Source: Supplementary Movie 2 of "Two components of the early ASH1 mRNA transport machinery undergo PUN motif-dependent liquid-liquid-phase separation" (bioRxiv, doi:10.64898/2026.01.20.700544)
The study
The authors work with purified recombinant proteins from Saccharomyces cerevisiae. They ask how the nuclear factor Loc1p and the RNA-binding protein She2p interact, using pull-downs, a peptide array, cross-linking with mass spectrometry, and microscopy of protein mixtures.

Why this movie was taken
It belongs to the physical characterization of what is seen when the two proteins are mixed. There are no cells. It is a single grey-scale light-microscopy view with no apparent fluorescent marker, so grey levels reflect optical contrast and focus, not the amount of either protein. The general protocol mixes the proteins in equal ratios in HEPES buffer, pH 7.8, with 50, 150 or 250 mM NaCl, at room temperature, without crowding agents such as PEG. The exact protein and salt concentrations for this movie are not stated. No clock or scale bar is visible in the frames examined, and the frame interval and playback speed are not given.

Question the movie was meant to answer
What physical state is the material in this mixture in, judged by the shape of the objects and how they behave over time, alone and when near each other?

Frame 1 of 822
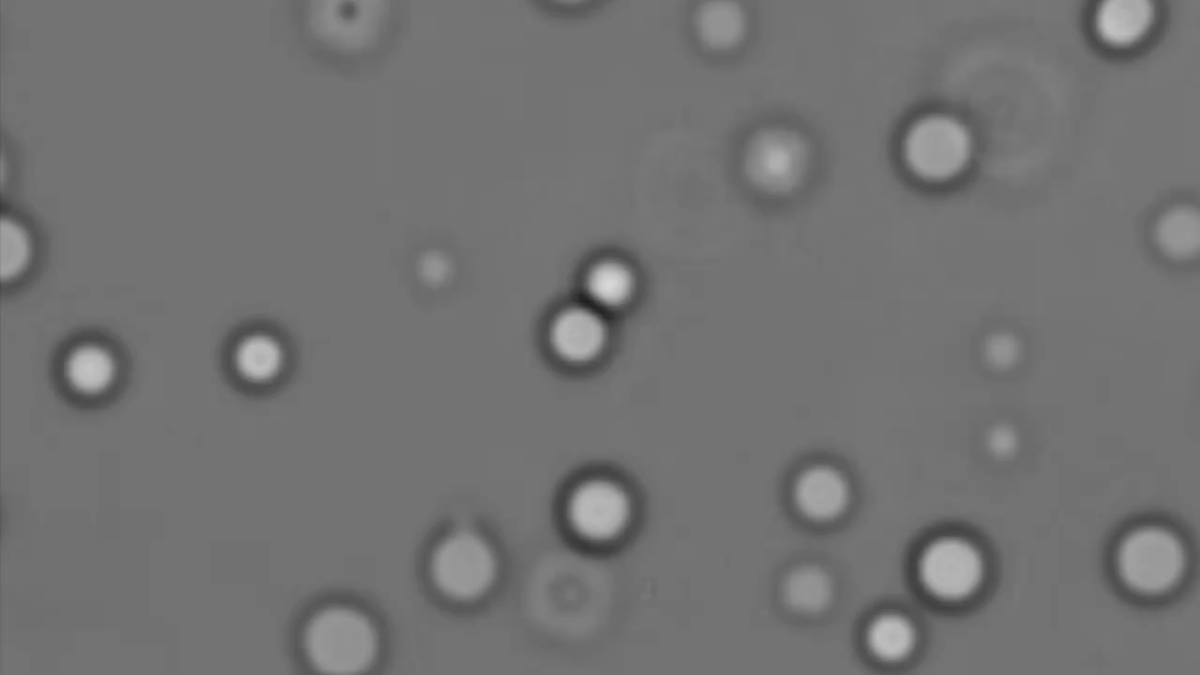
Loc1p and She2p appear to have separated from the buffer into many micron-scale, protein-dense bodies, probably condensates held together by many weak contacts. In yeast, She2p is a folded RNA-binding protein that assembles into elongated tetramers and binds ASH1 mRNA (PMC3474952). Loc1p is intrinsically disordered, carries repeated positively charged RNA-binding motifs and supports immature ASH1 particles in the nucleus; with RNA it forms droplets, but Loc1p alone at 30 µM did not (PMC11662656). A tetramer offering several binding sites to such a flexible, charged partner could build a network without RNA or crowding agents, though this view cannot show which protein is in which body.

The bodies are nearly all round with smooth edges and come in several sizes, as expected if surface tension shapes a liquid; branched, angular aggregates are absent. One exception, at lower left, is drawn out into a faint tip like a teardrop. Most bodies are sharply outlined in one focal plane, while a few blurred, ringed ones lie at other depths and are probably suspended in the buffer.

Roundness alone does not prove fluidity, because a droplet can harden after rounding up. The test is contact: liquid bodies should merge and relax into one larger sphere, whereas gelled ones should stick or stay deformed. Near the centre, two bodies lie side by side, still separately outlined with no visible neck, so they have not fused, and they may even sit at slightly different depths.

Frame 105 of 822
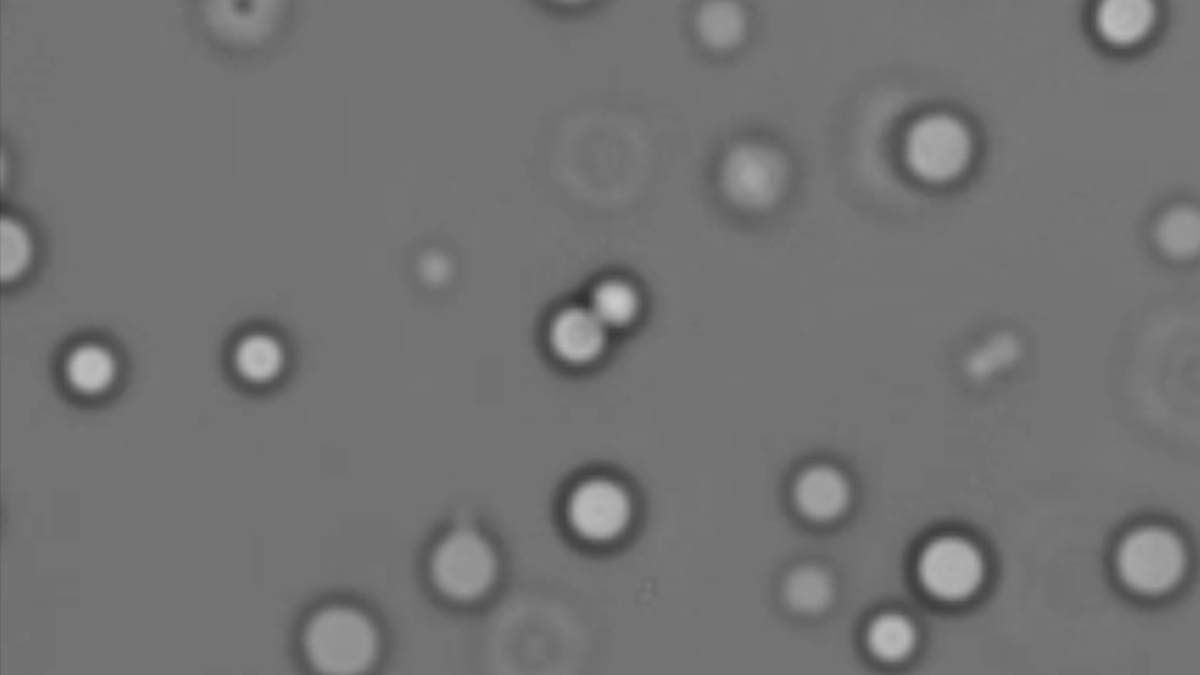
The central pair has made lasting contact, giving the first real test of fluidity. The smaller condensate at first jittered freely beside its fixed neighbour; at about frame 67 it shifted closer, and its random steps then fell about tenfold, so something now holds it. Attraction between the two protein-dense surfaces would do this. By frame 105 a thin bridge, only about a tenth of the smaller body's width, joins them, while both keep their own outlines. A liquid should widen that neck; two stuck solids should leave it thin.

The lower of the small pair right of centre wandered up to its stationary neighbour, and the two now form one short, elongated body with a slight waist. The mobile one blurred and sharpened as it came, so it also changes depth and may only be passing above or below its partner. This overlap is not yet a contact.

Most sharply focused condensates stayed in place, probably resting on the glass. The blurred ones jitter and mostly drift the same way, consistent with Brownian motion plus weak flow in the buffer.

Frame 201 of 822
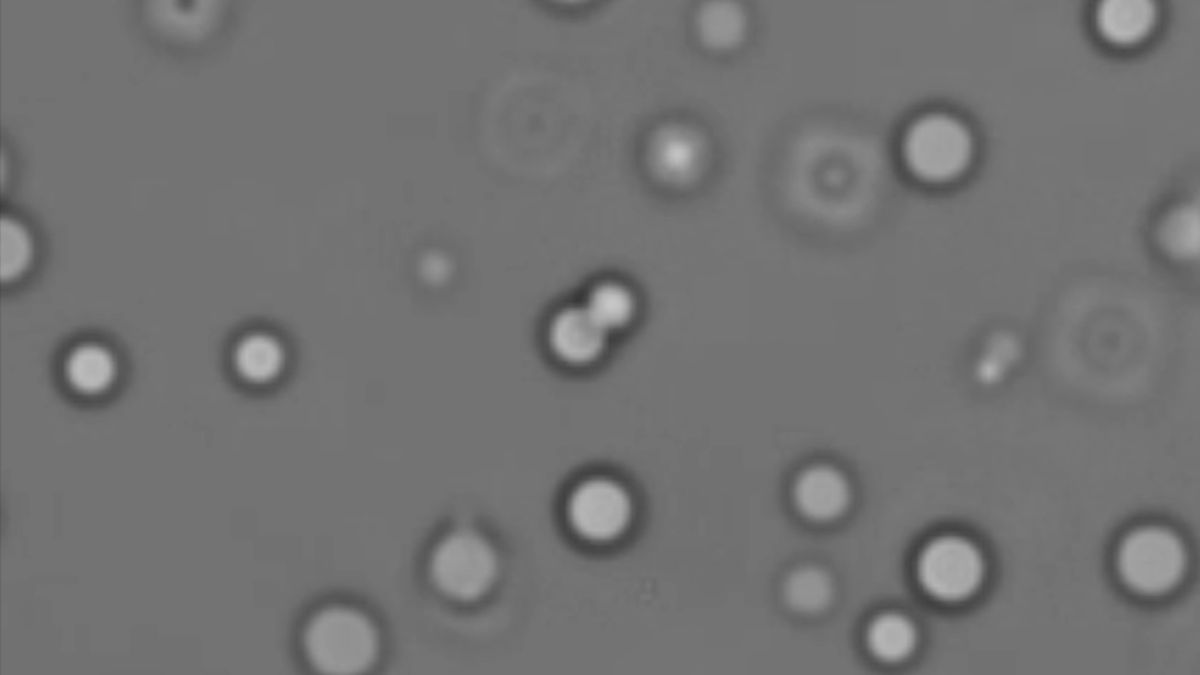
The central condensates are coalescing. The neck between them has widened from a thin bridge to about 60% of the smaller body's width, and the joined length has shrunk from about 2.3 to 2.15 times the width, all gradually and without the smaller body regaining its jitter. Surface tension pulling protein-dense liquid into the sharply curved notch would do this; two rigid bodies stuck together would keep a fixed neck. Both lobes are still easy to see, so fusion is at an early stage.

The small pair right of centre has not joined: the mobile condensate moved clear of its fixed neighbour, then returned, and the two touch or overlap again. It brightened and blurred repeatedly as it moved, so it is probably diffusing in depth as well as sideways and had passed above or below its partner. Any bond was weak and reversible.

Blurred condensates keep drifting together, one emerging from behind a large settled condensate without merging or moving it, which fits passage at another depth. Isolated settled condensates stay round, but several have become a few per cent wider and slightly dimmer, which suggests that they are slowly flattening onto the glass.

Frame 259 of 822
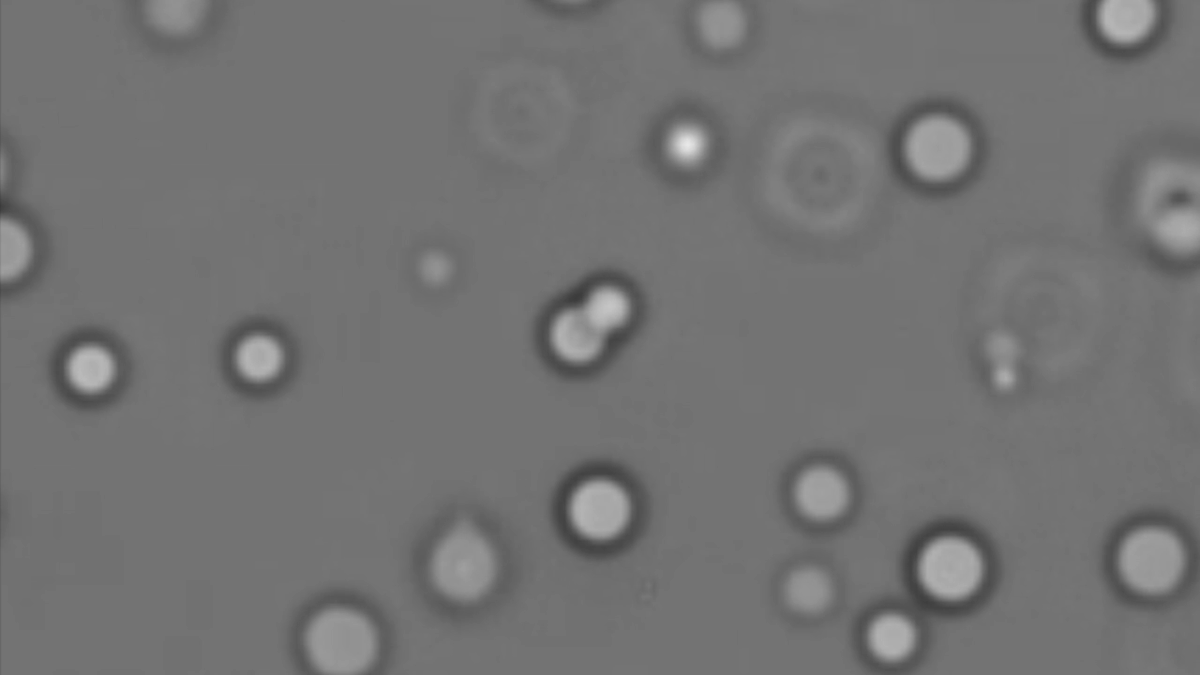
The central pair keeps coalescing: its neck has widened from about 60% to nearly 80% of the smaller condensate's width, and the joined body has shortened to about twice its width. The two lobes are still distinct, but such steady filling of the notch is what surface tension does to a viscous liquid. Sliding of one disc over the other would shorten the pair too, but it would not hold the smaller body free of Brownian jitter.

In the small right-hand pair, the mobile condensate swung from its neighbour's lower left to below it, nearly separated, then closed the gap again. It probably remains free to diffuse, although a loose tether could also keep it nearby.

The teardrop-shaped settled condensate at lower left keeps the tip it has had since the start. A blurred ring that lay beside it has moved across it in projection, adding a bright spot inside its outline without changing the tip. The ring is therefore probably at another depth, and the tip has another cause, such as a small attached condensate or local sticking to the glass.

Settled condensates stay equally sharp while one suspended neighbour sharpens and another blurs, supporting individual depth changes rather than refocusing.

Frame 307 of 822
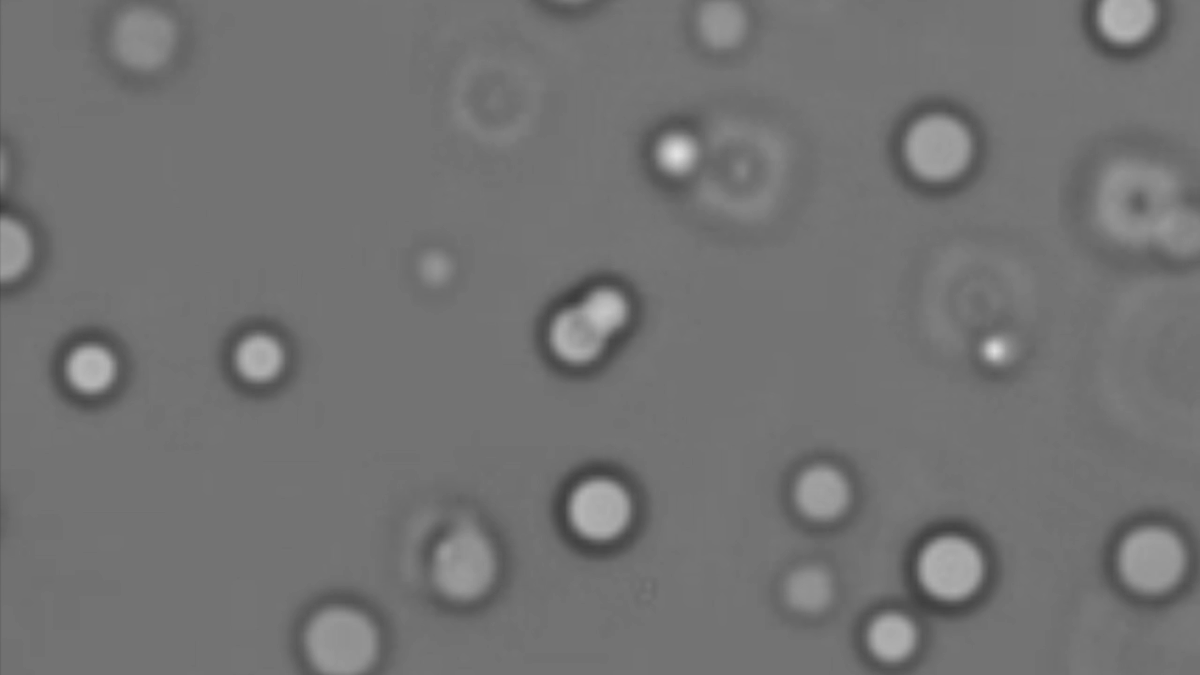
The small right-hand pair has probably joined. The mobile condensate closed on its neighbour, the two became one elongated body, and from about frame 299 a single bright, compact spot remains. Its wandering shrank sharply at the same time: it has stayed on its neighbour's position, with a faint shoulder on one side. The spot is brighter and more compact than the flat, dim neighbour was, as expected if the small droplet now sits on top of it. It has parted after overlaps before, so lasting attachment and rounding would still be needed to confirm fusion.

In the central pair, the neck has widened until it is nearly as wide as the smaller condensate, and the body has shortened further. The inner boundary and a shallow waist remain, so coalescence is well advanced but incomplete.

A blurred condensate emerged from behind the teardrop-shaped one, whose tip persists. If this is the ring that crossed it earlier, it passed at another depth and did not fuse to make the tip.

Another suspended condensate drifted up to the small bright one, sharpening as it came, while both remained distinct.

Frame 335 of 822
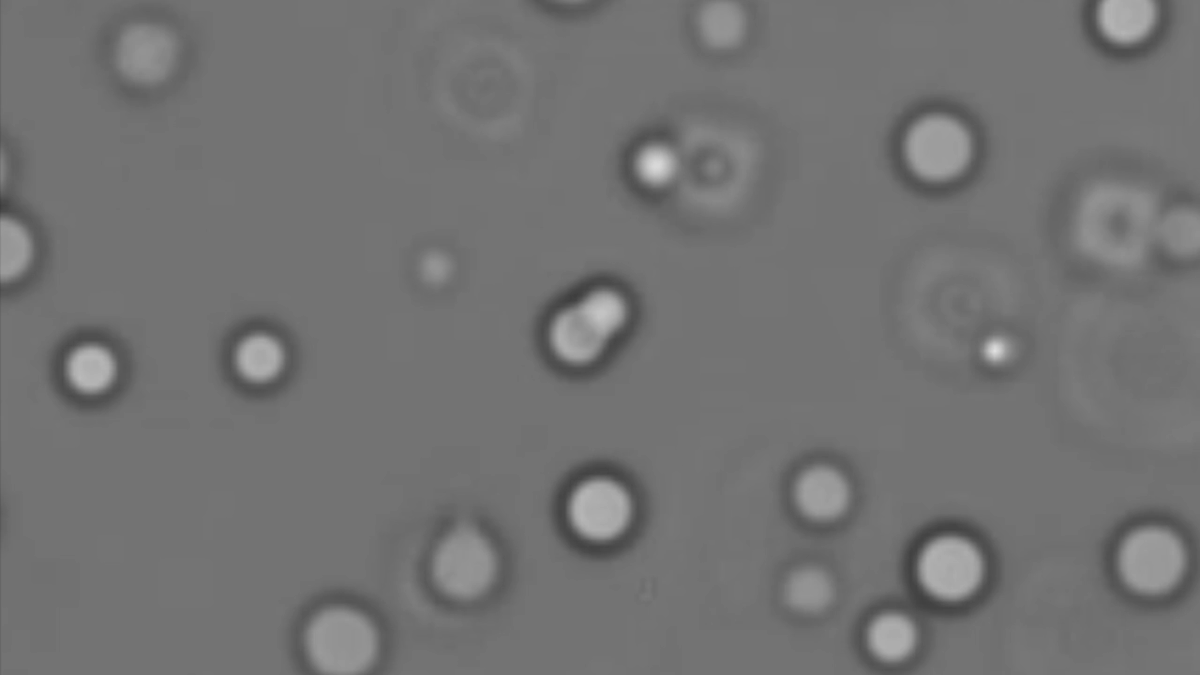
Suspended condensates kept drifting past settled ones without fusing. At the right edge, a ringed condensate that overlapped a settled disc slid away and left the disc round and separately outlined, as expected if they lay at different depths.

The small bright condensate above the central pair is also mobile: it moved together with its blurred neighbour, keeping a similar spacing. Other suspended bodies drifted the same general way, so shared flow can explain this without a bond.

The central pair keeps merging. The neck has now reached the full width of the smaller condensate, so the outline is closer to a capsule than to two lobes, and the body has shortened to about 1.8 times its width. An inner boundary and a faint notch persist, marking where the taller, brighter lobe meets the other.

The blurred body beside the teardrop-shaped condensate has mostly faded from view, yet the tip remains, strengthening the case that the tip has another cause, such as a small attached body or pinning to the glass. The compact spot in the small right-hand pair is now fixed in place, without the wandering of its mobile member, so that body is held there; a faint shoulder shows that it has not yet rounded into one body with its neighbour.

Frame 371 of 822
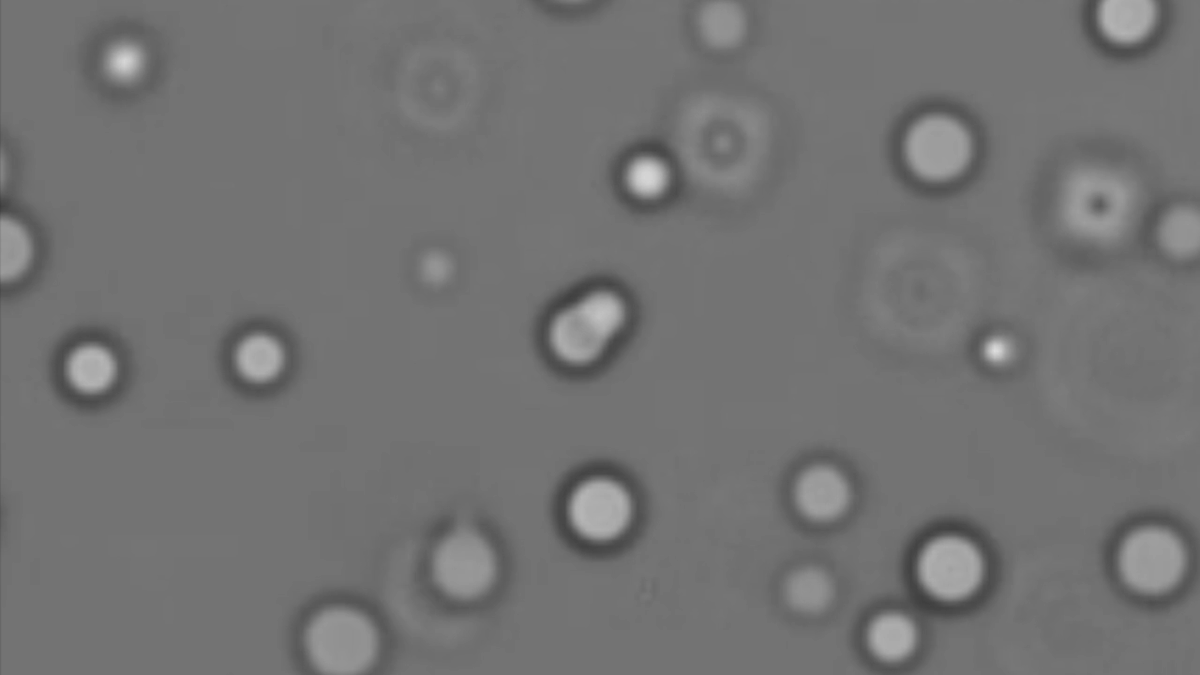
The suspended condensates are still diffusing independently rather than joining. The small bright condensate above the central pair drifted down and away while its blurred neighbour moved upward, opening the gap between them. Their earlier joint movement was therefore probably shared flow, not a bond. To the right, two ringed condensates drifted clear of the small or settled bodies they had overlapped without displacing or deforming them, as expected for passage at different depths.

The condensate at upper left shrank to a compact bright spot while settled ones stayed equally sharp. It most likely changed depth rather than losing protein.

The central pair continues to relax: the joined body has shortened from about 1.8 to 1.7 times its width. An inner boundary persists, but the change keeps the pace of a viscous liquid being rounded by surface tension, with no sign of stalling. The compact spot in the small right-hand pair has stayed fixed and has not separated again, so a brief passage is now unlikely, and fusion or firm sticking remain.

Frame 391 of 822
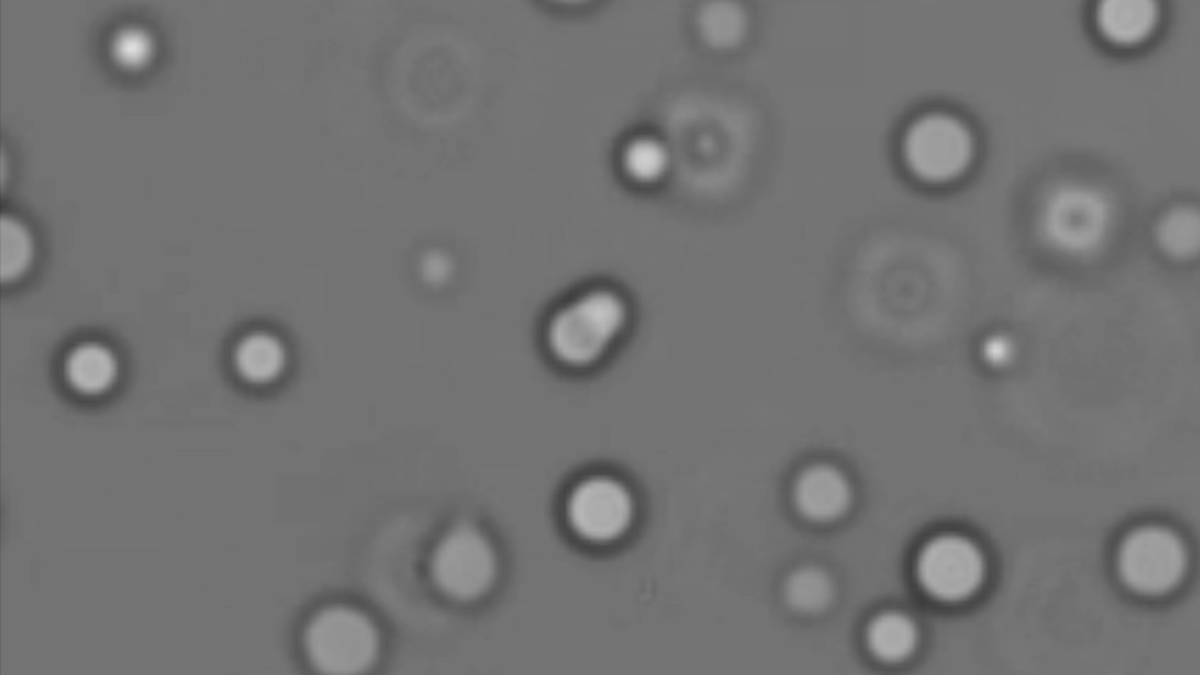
The condensates in suspension are still moving past one another without joining. The small bright condensate above the central pair moved upward while its ringed neighbour came toward it, reversing their recent separation until the two appear to touch. One is sharp and the other strongly ringed, so they almost certainly lie at different depths, and this is not a test of fusion. Their approach and retreat fits independent Brownian motion rather than attraction or a tether.

Several ringed condensates on the right drifted left, whereas the sharper mobile ones did not follow. Weak flow that is faster away from the glass could explain this, though diffusion contributes too.

The central body shortened a little more, to about 1.6 times its width, while its inner boundary stayed visible, so slow coalescence is still under way. The compact right-hand spot stayed in place and has begun to dim slightly, as a tall droplet would while sinking into the flat one beneath it. The teardrop's tip persists.

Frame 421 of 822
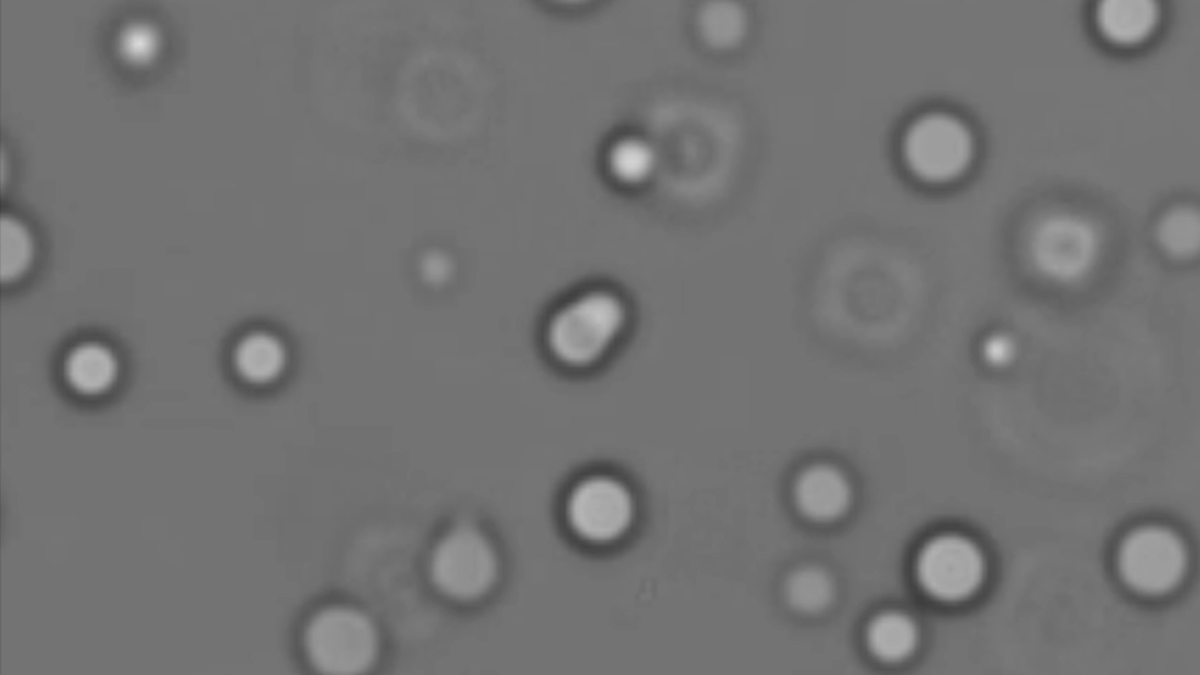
The suspended condensates kept wandering without fusing, while the settled ones stayed in place and round. The small bright condensate above the central pair and its ringed neighbour both moved left, staying about as far apart as before. They remain unequally focused, so shared flow explains this better than a bond. Two ringed condensates on the right also drifted left, one moving downward too, but the faint ring and the compact spot at upper left moved slightly right. Any flow is therefore weak or uneven, with Brownian motion accounting for much of the movement.

The central pair keeps coalescing. Its outline has become almost free of notches, and the body has shortened to about 1.55 times its width, although the inner boundary still separates a brighter lobe from a duller one. That boundary probably marks a remaining height difference inside one connected body.

The compact right-hand spot stayed in place, dimmed further and became slightly wider. A droplet that had only stuck to its neighbour would keep its shape, so this favours two liquids settling into one. The teardrop keeps its tip, so it has not relaxed into a sphere.

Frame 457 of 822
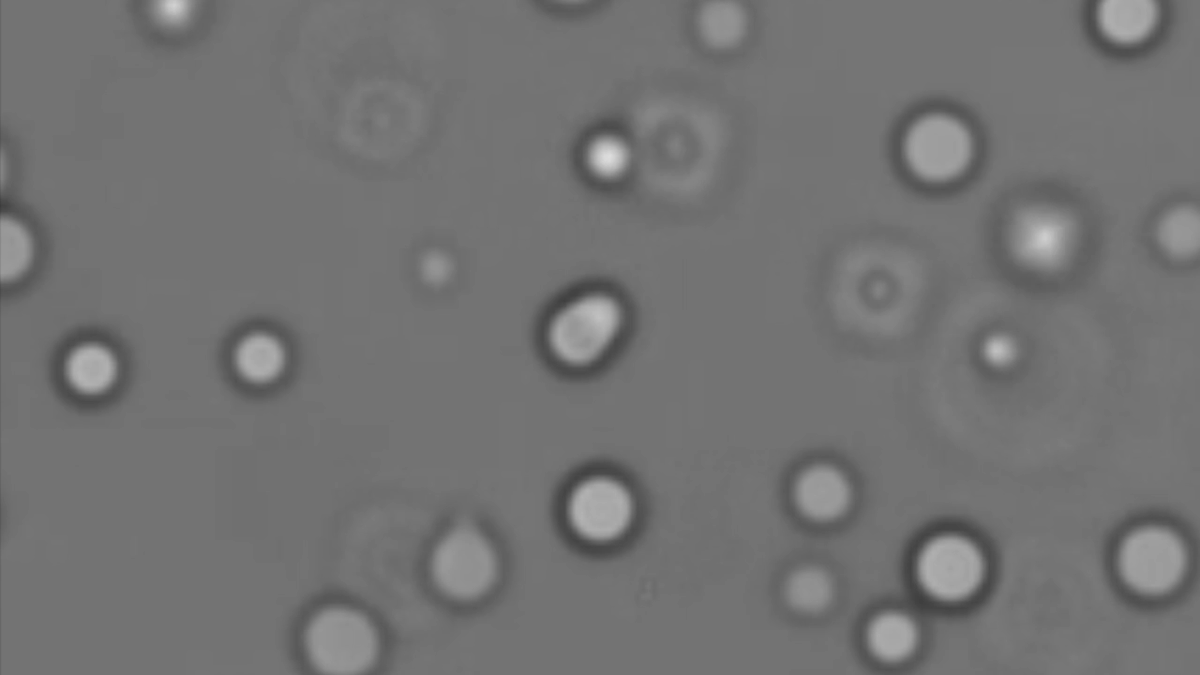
The central pair is now plainly coalescing into one body. Its shared outline has become egg-shaped rather than two-lobed, and it has shortened to about 1.46 times its width, continuing the steady relaxation since contact. Surface tension acting on a viscous, protein-dense liquid would do this, because it smooths the sharply curved notch first and then the long axis. A faint inner boundary remains and the body is still elongated, so fusion is incomplete. The smaller condensate merely sliding over its neighbour would not explain an outline that keeps smoothing toward a single sphere.

Elsewhere, suspended condensates passed without joining. A very faint, wide ring drifted left around the compact right-hand spot without displacing it, as expected at a very different depth. The ringed body above it condensed to a bright centre while its settled neighbours stayed equally sharp, so it probably moved vertically. The compact spot itself kept dimming in place, consistent with a droplet flattening. The teardrop keeps its tip, so whatever holds that shape has not relaxed.

